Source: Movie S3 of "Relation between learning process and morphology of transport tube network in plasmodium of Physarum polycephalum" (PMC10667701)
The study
The plasmodium is one large, multinucleate amoeboid cell with a network of transport tubes (veins) that carry cytoplasm. The authors made plasmodia cross agar bridges, with or without the aversive chemical quinine, once a day from a start food block to a goal food block, and asked how the tube network relates to habituation. Each day's covered goal block became the next day's start block.

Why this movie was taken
It is the control series (bridges without quinine). The four panels, left to right, are the goal blocks on Days 1 to 4. Each is a round oat-extract agar block 18 mm across; the bridge touches its lower edge. Transmitted yellow light (about 580 nm), greyscale, no stain, brightness adjusted linearly; recorded every 5 min. Each panel has its own clock in minutes of network time: zero is the end of that day's network observation, so values are negative. Panel 1 runs from -1299 to -131; the others are offset. The movie starts around the beginning of the covering stage.

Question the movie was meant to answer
How does the plasmodium occupy the goal block, what tube layout appears there, and does it differ between days?

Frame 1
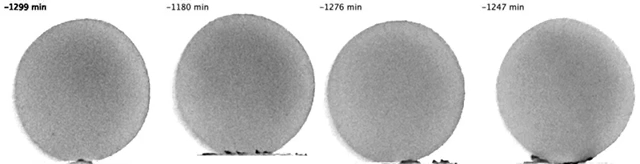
Each panel is waiting for one giant cell: a Physarum plasmodium, with many nuclei in a shared cytoplasm, that has crossed a quinine-free bridge and is reaching food. Its outer cortex is an actomyosin gel around a flowing interior. In Physarum generally, this cortex contracts rhythmically, with a period of about 1-2 min (PMC10234634), and drives cytoplasm back and forth through the veins, carrying nutrients, signals and the mass that pushes the front forward. Vein walls adjust to the flow they carry, but the pressures set by the whole network, rather than local flow alone, decide which veins survive (PMC10234634), so the network only partly records past flow. The clocks step about 1 min per frame, which can show contractions only as flicker but suits spreading and vein remodelling.

The control series asks how the cell occupies fresh oat agar, what veins it builds there, and whether this changes over four daily crossings without an aversive stimulus.

At this point all four blocks are essentially uncolonised. Dark, light-blocking material, probably thick protoplasm of the arriving front, sits only at the bridge contact, in a small patch on Day 1 and in several lobes on Days 2 and 4. The blocks' interiors show no front or veins; their smooth shading is probably the agar itself. Because the clocks are offset, these differences in arrival cannot yet be read as effects of experience.

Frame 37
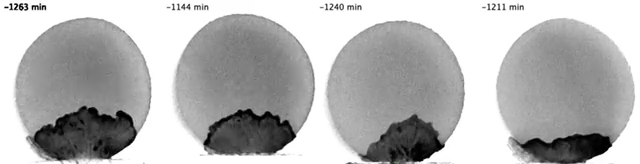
The plasmodium in every panel is now pouring onto the food, fanning out from the bridge contact. In 36 min the Day 1 front travels roughly 7 mm, about 0.2 mm/min, with Day 2 close behind. Day 3 starts as a single lobe and widens into a narrower fan, while Day 4 spreads mainly along the near edge and gains little depth.

The cell advances as rounded lobes that bulge, stall and merge into one sheet, probably because streaming pressure pushes endoplasm through weak spots in the cortex. Its densest protoplasm stays in the leading rim, and the sheet behind has thinned enough to pass more light. Branching streaks within the Day 3 fan converge toward the bridge, probably early channels feeding the front; Day 1 shows fainter, changing ones. No stable vein network exists yet.

So far the covered share of the block falls in day order, from about 23% on Day 1 through 20% and 14% to 8% on Day 4. One block per day, at one moment, cannot tie that order to experience; the amount of protoplasm arriving and the width of its contact with the block could produce it as well.

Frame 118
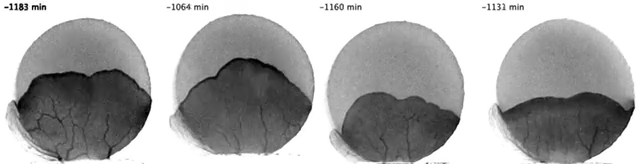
The plasmodium in every panel passes from pushing out thick, separate lobes to spreading as one smooth sheet, and it builds its first clear veins behind the front. The Day 1 front gains only about 1 mm in the first 40 min, while dense clumps persist behind its rim. As those clumps disperse and the lobes merge, it gains nearly 4 mm in the next 40. Day 3 likewise widens before it deepens. Probably the stiff, gelled protoplasm softens and is redistributed, so pressure drives a broad margin rather than many weak spots.

The veins converge on the bridge and thin out before the leading zone, as expected if shuttle flow from the bridge is carving channels through the sheet. Day 2 carries a branched tree about 45-60 min into this stretch, which changes contrast within minutes and then dims to a few faint veins as its front runs furthest ahead. Day 1 ends with the richest tree, with some branches joining. Vein visibility therefore reports momentary filling as well as structure.

Smoothing comes earliest on Day 4, then Days 2, 1 and 3. By the end Days 1 and 2 each cover about 60% of the block and Days 3 and 4 about 40%.

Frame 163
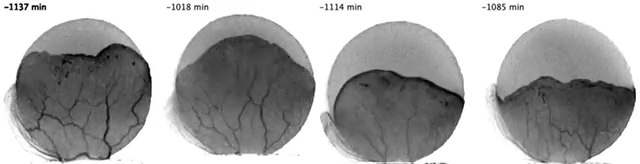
The plasmodium keeps covering food while its feeding veins consolidate behind the front. Over 46 min the Day 1-3 fronts gain roughly 2.5-3 mm and Day 4 about 2 mm, well below the initial 0.2 mm/min.

The smooth sheet does not last everywhere. Thick protoplasm piles up again behind the rim on Day 4, then Day 1, and more weakly on Day 3; Day 2 stays free of clumps, although its dark rim thickens and thins within minutes. On Day 1 this band breaks into spots that fade within about 15 min, while a thinner lobe bulges out beside it. Probably endoplasm collects where the margin stalls, then is carried off as the front yields nearby, though local gelation could also make the clumps.

Day 1's veins fade and then return along much the same routes, with stout trunks and cross-links. Day 2's dimmed tree fills again and branches further. Days 3 and 4 remain finer. Because vein darkness fluctuates within minutes, probably with contraction and filling, persistent routes are better evidence of remodelling than momentary thickness.

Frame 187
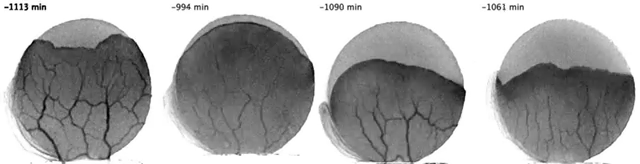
The plasmodium keeps advancing while its veins extend into territory that was leading sheet shortly before. In 24 min the Day 2 and 4 fronts gain nearly 2 mm, and Days 1 and 3 about 1-1.5 mm; Day 2 has only a thin crescent of food left. Day 1 still leads with two shoulders flanking a lagging middle.

Early on, diffuse dense patches appear just ahead of prominent veins on Days 1 and 4, then spread or vanish within minutes. This fits veins discharging endoplasm into the open sheet, though local contraction could also thicken it. On Day 4 a vein reaches the clump behind the rim, which then disperses, perhaps drained or remoulded into channel.

Day 3, previously sparse, builds stout, cross-linked trunks. Day 1's network fades, then returns along old trunks with finer branches reaching forward. Veins on Days 2 and 4 peak, then thin, so vein prominence still shows no trend across days.

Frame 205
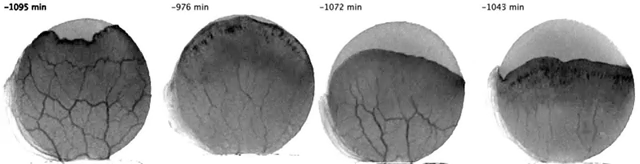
The plasmodium alternates between spreading and piling protoplasm behind its margin, and the two phases are clearest on Day 4. There the front gains about 1 mm, mostly in the first 10 min. Short, dense streaks then appear near both flanks and join into a band just behind the rim, while the front nearly stops and the veins behind it thin. Probably endoplasm delivered through those veins is being stored or gelled where the margin resists, though local contraction could also thicken it.

On Day 2 the cell reaches the far edge, and similar streaks spread along that margin, so its earlier smoothness was also temporary. Lack of fresh agar may cause the pile-up here, but not on Day 4, where food remains ahead.

Day 3 stays smooth and gains about 1.4 mm; its trunks fade, then refill along the same routes. On Day 1 the shoulders close in on the last food, while a transverse vein now links the trunks behind the front, replacing some forward branches and probably sharing flow sideways.

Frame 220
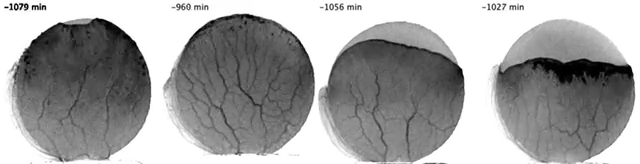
The plasmodium is moving the same protoplasm between veins, open sheet and margin, and its front advances or stalls accordingly. On Day 1 the transverse vein breaks up within about 8 min as the sheet ahead of it darkens, so it was not a lasting link. The lagging middle then gains about 1.5-1.8 mm, leaving a sliver of uncovered agar. Vein contents were probably released into the sheet and helped push the front. Dense spots later gather along the flanks, where no fresh agar remains.

On Day 2 the veins nearly vanish, then refill into a tree reaching toward the far edge, while the clumps there shrink. The veins may be draining them.

On Day 4 the streaks condense into a thick band with backward-pointing fingers, and the front barely moves. Its persistence favours storage or gelation over a single contraction, even as branched veins return behind it. Day 3 gains about 1.2 mm while its cross-links fade and its trunks persist.

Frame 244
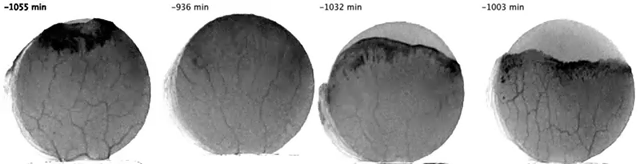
The plasmodium appears to repeat one slow cycle in all four crossings, at different stages: protoplasm gathers behind the margin, condenses, then disperses as the sheet smooths or advances. Day 3, until now smooth, enters the cycle as streaks spread behind its rim into a band, its trunks fade and its front gains only about 0.5 mm. On Day 1 the veins nearly vanish first. Scattered spots then condense over about 15 min into a dense mass at the far edge while the sheet behind it clears, and fine, linked veins return only as the mass forms.

That order weakens my earlier idea that visible veins fill these piles. The protoplasm is probably drawn largely from the sheet, perhaps by cortical contraction, and gelled.

Day 4 is unloading: stout veins meet the band, which thins as a lobe bulges forward about 1.5 mm on one flank. On Day 2 the clumps disappear, then the veins fade as the far sheet darkens diffusely. These phase differences make single-moment comparisons between days unreliable.

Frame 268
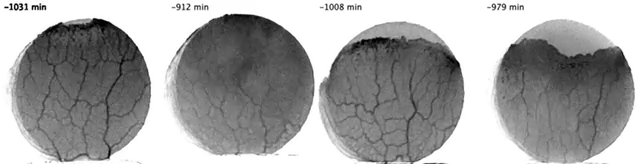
The plasmodium is unloading its packed margins, and Days 1 and 3 do so in the same order. The mass first compacts into a thin, dense rim while the front stays nearly still, on Day 1 just short of a last sliver of agar. Trunks and cross-links then thicken along existing routes, and only afterwards does the rim break into spots, from one side first on Day 3. Because the veins thicken while the rim is still intact, their filling probably draws first on the sheet or bridge; the rim may then soften and drain into them.

Day 4 shows what loosening does for movement. Smooth lobes on both flanks advance about 1.1-1.5 mm where the band has dispersed, while the middle, still clumped, gains less than 1 mm, leaving a notch. This supports a stiff, gelled band resisting pressure. Its veins fade overall, leaving one prominent trunk.

Day 2, with its block covered, loses nearly all visible veins into a diffusely thick sheet; fine ones then return from the bridge. Redistribution therefore continues without new ground to cover.

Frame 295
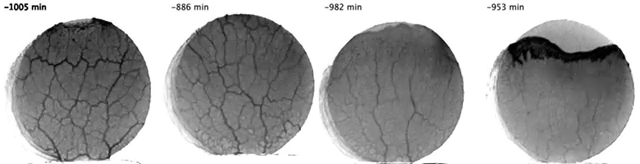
The plasmodium on Day 4 reloads its margin, showing that softening and packing alternate. Its ragged front first smooths, with the left lobe gaining about 0.7 mm, and then stops. Streaks appear behind the rim on that flank, spread along the front and fuse into a dense band within about 20 min. Meanwhile the veins nearly vanish and the sheet clears, again suggesting that contraction draws protoplasm forward from the sheet, where it gels. Day 4's previous comparable band peaked about 75 min ago, hinting at a slow cycle far longer than the minute-scale contractions, though two episodes cannot establish a period.

Day 3 is in the opposite phase: thin lobes emerge beyond the clumped band, which fades as the front gains about 1.5 mm. Its cross-links thin but its trunks persist, so less stored mass at the rim again accompanies movement.

On covered ground, Day 2 refills a stout, linked tree reaching the far edge. Day 1 rebuilds a transverse vein as its right-hand trunk thins, probably rerouting flow between existing trunks.

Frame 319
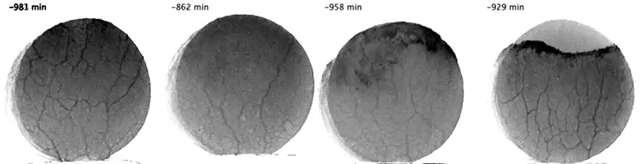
The plasmodium on Day 3 finishes covering its block within about 8 min, and Day 1 closes its last sliver a few minutes later with a thin sheet, after stalling there for over an hour. Day 3 then starts packing again. Speckled clumps appear behind the far margin and condense into a dense mass on one shoulder, while the trunks fade and the sheet between clears. Late on, more clumps form well inside the opposite flank, so packing needs no stalled rim. Local gelation or contraction of the sheet probably suffices.

Day 4 unloads. Its veins fill over about 15 min as the band narrows and the sheet behind it darkens. I attributed early vein filling mainly to sheet or bridge; here the band is probably a source too. The front gains nothing, and one lobe's crest draws back about 0.5 mm, consistent with contraction squeezing endoplasm rearward.

On covered ground, Day 1's transverse vein dissolves again as branches reach the thickening far sheet. Day 2's stout tree almost vanishes while its far half darkens, again suggesting recurrent exchange between veins and sheet.

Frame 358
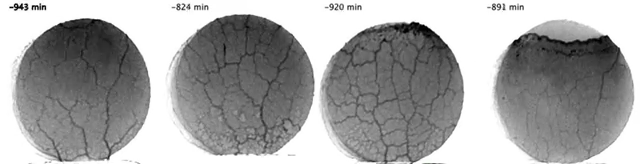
The plasmodium on Day 4 restarts its advance without first clearing its packed margin. Its parallel veins become cross-linked, and a stout oblique branch briefly joins the trunk running to one corner of the margin. A thin lobed sheet then pushes past the band, gaining about 1.5 mm, mostly in the last 20 min. The old band stays behind as a thinning, broken line while a new dense rim forms ahead. Endoplasm probably leaks through weak spots in the gelled band, so I overstated that the band must disperse before the front can move. As the veins fade to one trunk, the sheet behind the margin darkens, consistent with veins emptying into it.

Day 3 gathers its interior clumps into the far margin within about 6 min, then builds a polygonal network as that mass shrinks, probably draining it.

Day 2's veins fill, fade and refill along shared routes within about 20 min, so vein filling can cycle faster than margin packing. Near its bridge, pale islands between fine veins hint that the sheet is thinning into network. Day 1's forward veins thicken, then fade into a darker far sheet.

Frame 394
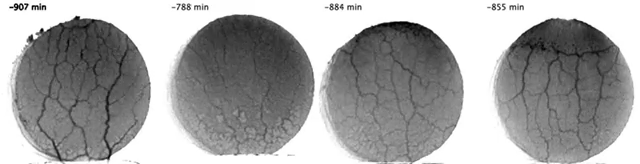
The plasmodium on Day 4 finishes covering its block while remodelling its abandoned band. The dense leading rim dissolves within about 12 min as the band behind it swells into a row of short, thick clumps, so protoplasm probably slips rearward or gels there anew; it was not simply fading, as I implied. A smooth, thin sheet then crosses the last 3 mm or so in about 35 min. The clumps shrink from the middle outward as several trunks thicken. A transverse vein grows along the band's rear edge, faint at first and stout by the end, joining them. The band's boundary probably became a collecting channel, though Day 1's similar link dissolved.

On Day 1 the veins fill strongly, thin and refill along fixed routes, while small, dense lobes push beyond the block's far rim, perhaps exploring past the food. Day 3's far mass becomes diffuse as its veins fade, then return. Day 2's veins empty into a dark far sheet, but its pale-island mesh near the bridge persists and enlarges, supporting lasting remodelling there.

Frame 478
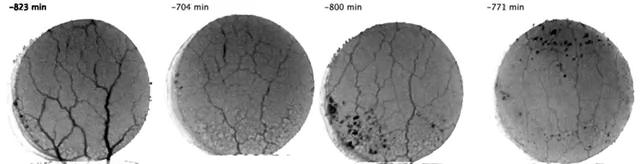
With their blocks covered, the plasmodia keep redistributing protoplasm, and packing no longer needs an advancing edge. On Day 4 the transverse vein dissolves within about 30 min, so it did not become a lasting collecting channel as I suggested. The thick far sheet then condenses into separate clumps while the veins thin; some bulge past the rim, and others appear progressively deeper inside, before the far ones shrink.

On Day 3 the far mass gives way to a rim vein that briefly joins the trunks, then fades. About 50 min later, dense clumps erupt within roughly 12 min on one bridge-side flank, in a zone that had opened into pale-island mesh. Local contraction and gelation of the sheet probably suffice, though inflow from the refilling veins could contribute.

Day 1 consolidates: its far-rim lobes mostly withdraw, and a few trunks thicken while the forward mesh thins, as expected if flow concentrates in the widest routes. Day 2's two trunks extend from the bridge through its persistent mesh into a branched tree that lasts, with fluctuations, over 50 min.

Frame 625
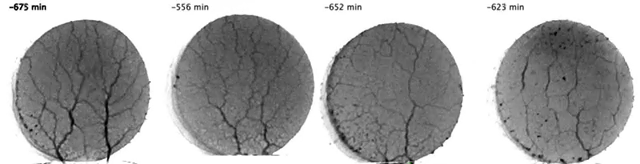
The plasmodia are settling their long-distance traffic into fewer trunks while stored protoplasm keeps shifting around them, and their thick far sheets grow more translucent in every block, probably as mass spreads out. On Day 1 the middle trunk leaves its own bridge entry and joins the left one, so two stout roots now serve the block. This probably reflects shared flow favouring one widening route as the other shrinks.

Day 3's flank clumps disperse within 26 min. Within another 24 min a dense band forms along the same margin, joined to the right-hand trunk by an oblique vein. The band and vein thin together; patches briefly return before fading, leaving that trunk dominant.

On Day 4 clumps spread toward the bridge, and a transverse vein returns behind the far ones, tied to the bridge by branches while the clumps are still dense. Most clumps then shrink over about 60 min, and stout parallel veins dominate only later. The veins may thus drain the clumps directly, although softening into the sheet remains possible.

Day 2's trunks fluctuate along fixed routes, but its pale-island mesh loses contrast, so I overstated its permanence.

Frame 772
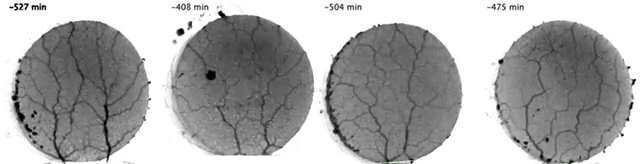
The plasmodia are pruning side routes into coarser networks, while packing shifts mainly to their outer margins. On Day 4 the clumps dwindle as lobes bulge past both flanks, and the central trunk fades. Stout cross-linked veins then reach toward the enlarged lobes on one flank. Within the next 26 min those lobes shrink and the cross-links thin, leaving a continuous trunk nearer that flank. Probably exchange with the lobes widened this detour, which through-flow then kept.

Day 1 keeps its two roots but changes what they serve. The stout middle route thins over about an hour as a vein nearer the lobed flank becomes the left root's trunk, and the far central vein turns into the right trunk.

On Day 3, thick lobes swell and shrink repeatedly along the same margin as the fine mesh beside it coarsens into larger polygons. A second trunk catches up with the first, so the single-trunk dominance I described was temporary.

Day 2 sends ragged protrusions beyond its far rim, probably exploring. Late on, a compact mass beside a forward vein grows from a speck to over 1 mm wide within about 6 min; local contraction and gelation or inflow from that vein could make it.

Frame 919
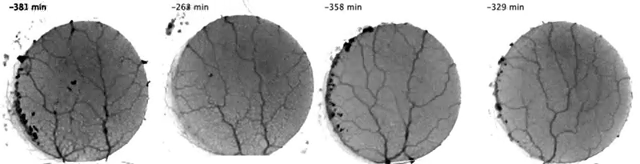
The plasmodia keep reassigning their main routes as the networks coarsen, most clearly on Day 4. Lobes on the flank served by the detour nearly vanish within about 35 min, while those on the other flank persist and later enlarge. Over roughly 90 min the trunks near both flanks thin as a stepped central trunk thickens, so my claim that through-flow had kept the detour was premature; one stout root finally feeds two forward branches. Falling demand at that margin probably shifted the flow, although the other flank's trunk thins despite its lobes.

On Day 2 the compact mass first reaches about 1.7 mm as small patches speckle the far sheet, then shrinks to about 0.4 mm, probably softening back. Thin protoplasm ventures beyond the far rim and mostly fades. Both trunks reach that rim for a time, but late on one far-rim vein crosses to the other root.

On Day 3, fine polygons give way to a simpler V of trunks, which fade and refill before flank lobes swell within the last 24 min. Day 1's central vein rejoins the left root, then swings back to the right trunk. Its vein to the flank lobes fades, and another darkens only after a lobe cluster has swollen at its end.

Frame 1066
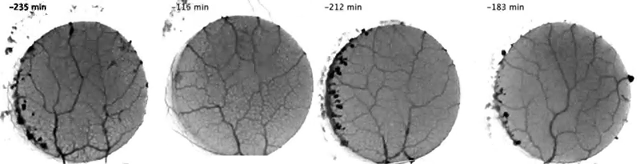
The plasmodia keep adjusting their routes to active margins, and Day 1 also rewires a lasting one. There the far-rim vein becomes a stout central route joining the left root, while the right trunk's forward part thins. The vein to the flank lobes fades as well. Near the far rim two dense masses erupt beside a flickering branch and grow for about 20 min before shrinking; the branch weakens as they grow, so delivery through it is doubtful and local contraction or gelation at least as likely.

On Day 4, cross-linked veins and lobes appear together on the bare flank and fade within about 50 min, except for small remnants. A new lobe with a stout branch returns there, while the central trunk persists throughout, so local demand need not displace it.

Day 2 packs briefly on its left flank. A mass at the block's edge grows from a speck to about 1.5 mm within 12 min, by -206, then thins over about 20 min to a pale stain. Its protoplasm past the far rim also fades; the right trunk then thins and pale islands spread inward, probably as sheet drains. On Day 3, flank lobes and trunks fade and refill, and cross-links return, so the simpler V was temporary.

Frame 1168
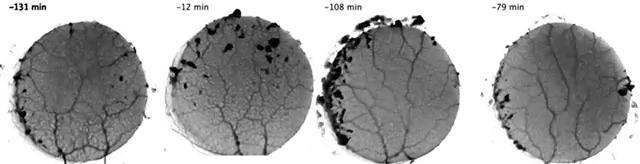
The plasmodia keep their main roots while protoplasm packs and softens elsewhere, and Day 2, which had packed only briefly and locally before, packs widely shortly before its clock zero. There the right trunk refills within 18 min, so its thinning was temporary, and pale-island mesh persists. A dense mass beside an existing vein on the left flank grows from a speck to about 1.7 mm between -58 and -48, and a lobe swells again where the earlier edge mass left its stain. By -12 the first mass has broken up, new clumps dot the far half and the forward veins have thinned. Scattered onset favours local gelation or contraction of the sheet over delivery by one vein, while the reused site suggests that some patches pack more readily.

Day 3 couples veins to its margin more closely. A stout oblique vein and the flank mass it meets swell together, then the vein thins within 18 min. Later, lobes appear at the far rim before the vein to them thickens, suggesting that exchange with the lobes widens it; lobes and vein also pulse together within minutes, probably with contraction.

Day 4 loses many cross-links, leaving long, roughly parallel trunks as lobes alternate between flanks. Day 1's central route fades although its roots remain, so I overstated its permanence.

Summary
The plasmodium colonises food by moving one shared cytoplasm between a spreading sheet, its margin and the veins behind. In each panel it poured from the bridge onto bare agar, at first about 0.2 mm/min on Day 1 (-1299 to -1263). Branched veins were clear behind the front by about 120 min into the movie. Spreading then alternated with packing: protoplasm condensed into a dense rim, probably by contraction and gelation, then softened, leaked forward or dispersed as veins refilled. Advance usually slowed during packing, but on Day 4 thin sheet also slipped past an intact band.

Day 2 was covered first, about 3.2 h after the movie began; Days 1 and 3 followed near 5.1 h, Day 1 after stalling for over an hour at a last sliver, and Day 4 near 6.4 h (around -860 on its clock). For the next 12 h or more the thick far sheets thinned, veins faded and refilled along shared routes, and traffic settled into fewer trunks from the bridge. Cross-links came and went, and forward veins switched between roots. Clumps and lobes kept forming, mainly at margins; Day 2 packed locally twice (-404 and -206) and widely just before its clock zero.

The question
The movie answers partly. It clearly shows occupation: a broad sheet spreads from the bridge with veins trailing it (Day 1 frames -1095 and -1005). The layout is a linked tree rooted at the bridge, later coarser (-675), then two main roots on Days 1 and 2, a V on Day 3 and several long, roughly parallel trunks on Day 4 (last frame).

The days do differ. Early coverage fell in day order (about 23, 20, 14 and 8% at 36 min), and Days 1 and 2 stayed ahead at two hours, but completion ran Day 2, then 1 and 3, then 4, and vein prominence followed no order. With one block per day these differences cannot be assigned to experience. In the quinine series (Video 4), covering was fastest on Day 1 and slowest on Day 2, so day-to-day spread is large there too. Its late networks on Days 2 to 4 look more mesh-like and less rooted at the bridge than these, which one series cannot establish as an effect of quinine or habituation.

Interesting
1. The margin packs and unloads slowly. Between about 3 and 8 h, vein refilling repeated roughly every 65-75 min on Days 2 to 4, and about every 95 min on Day 1, with dense packing largely out of step. The repetition is not detectable late in the movie. This could be a gel-sol cycle separate from the 1-2 min contraction rhythm. I am confident of the alternation and moderately of its spacing, which rests on only a few cycles. Kymographs from many blocks, F-actin labelling and actomyosin inhibitors would test it.

2. Late lobes and clumps favour the left flank in all four panels, strongly on Days 1 and 3, and Day 2's eruption also starts there. An environmental gradient, such as light or humidity, could bias storage or exploration, although the block's side wall may simply be more visible there. The quinine panels, whose visible wall is on the other side, have too few late edge masses to decide. My confidence is high for the pattern and low for the cause. Rotating blocks and viewing vertically would separate these.

3. Veins can nearly vanish and return along the same routes, while other persistent trunks are lost. Channel walls may outlast their filling, storing a temporary route memory. Other work finds that vein fate depends on the whole network as well as local flow, with a delay of 1-3 min (PMC10234634), which could explain why stout trunks are still lost. I am fairly sure of the reappearance, but the mechanism is a guess. Tracking tracer flow, imaging vein walls and briefly compressing a trunk would test it.

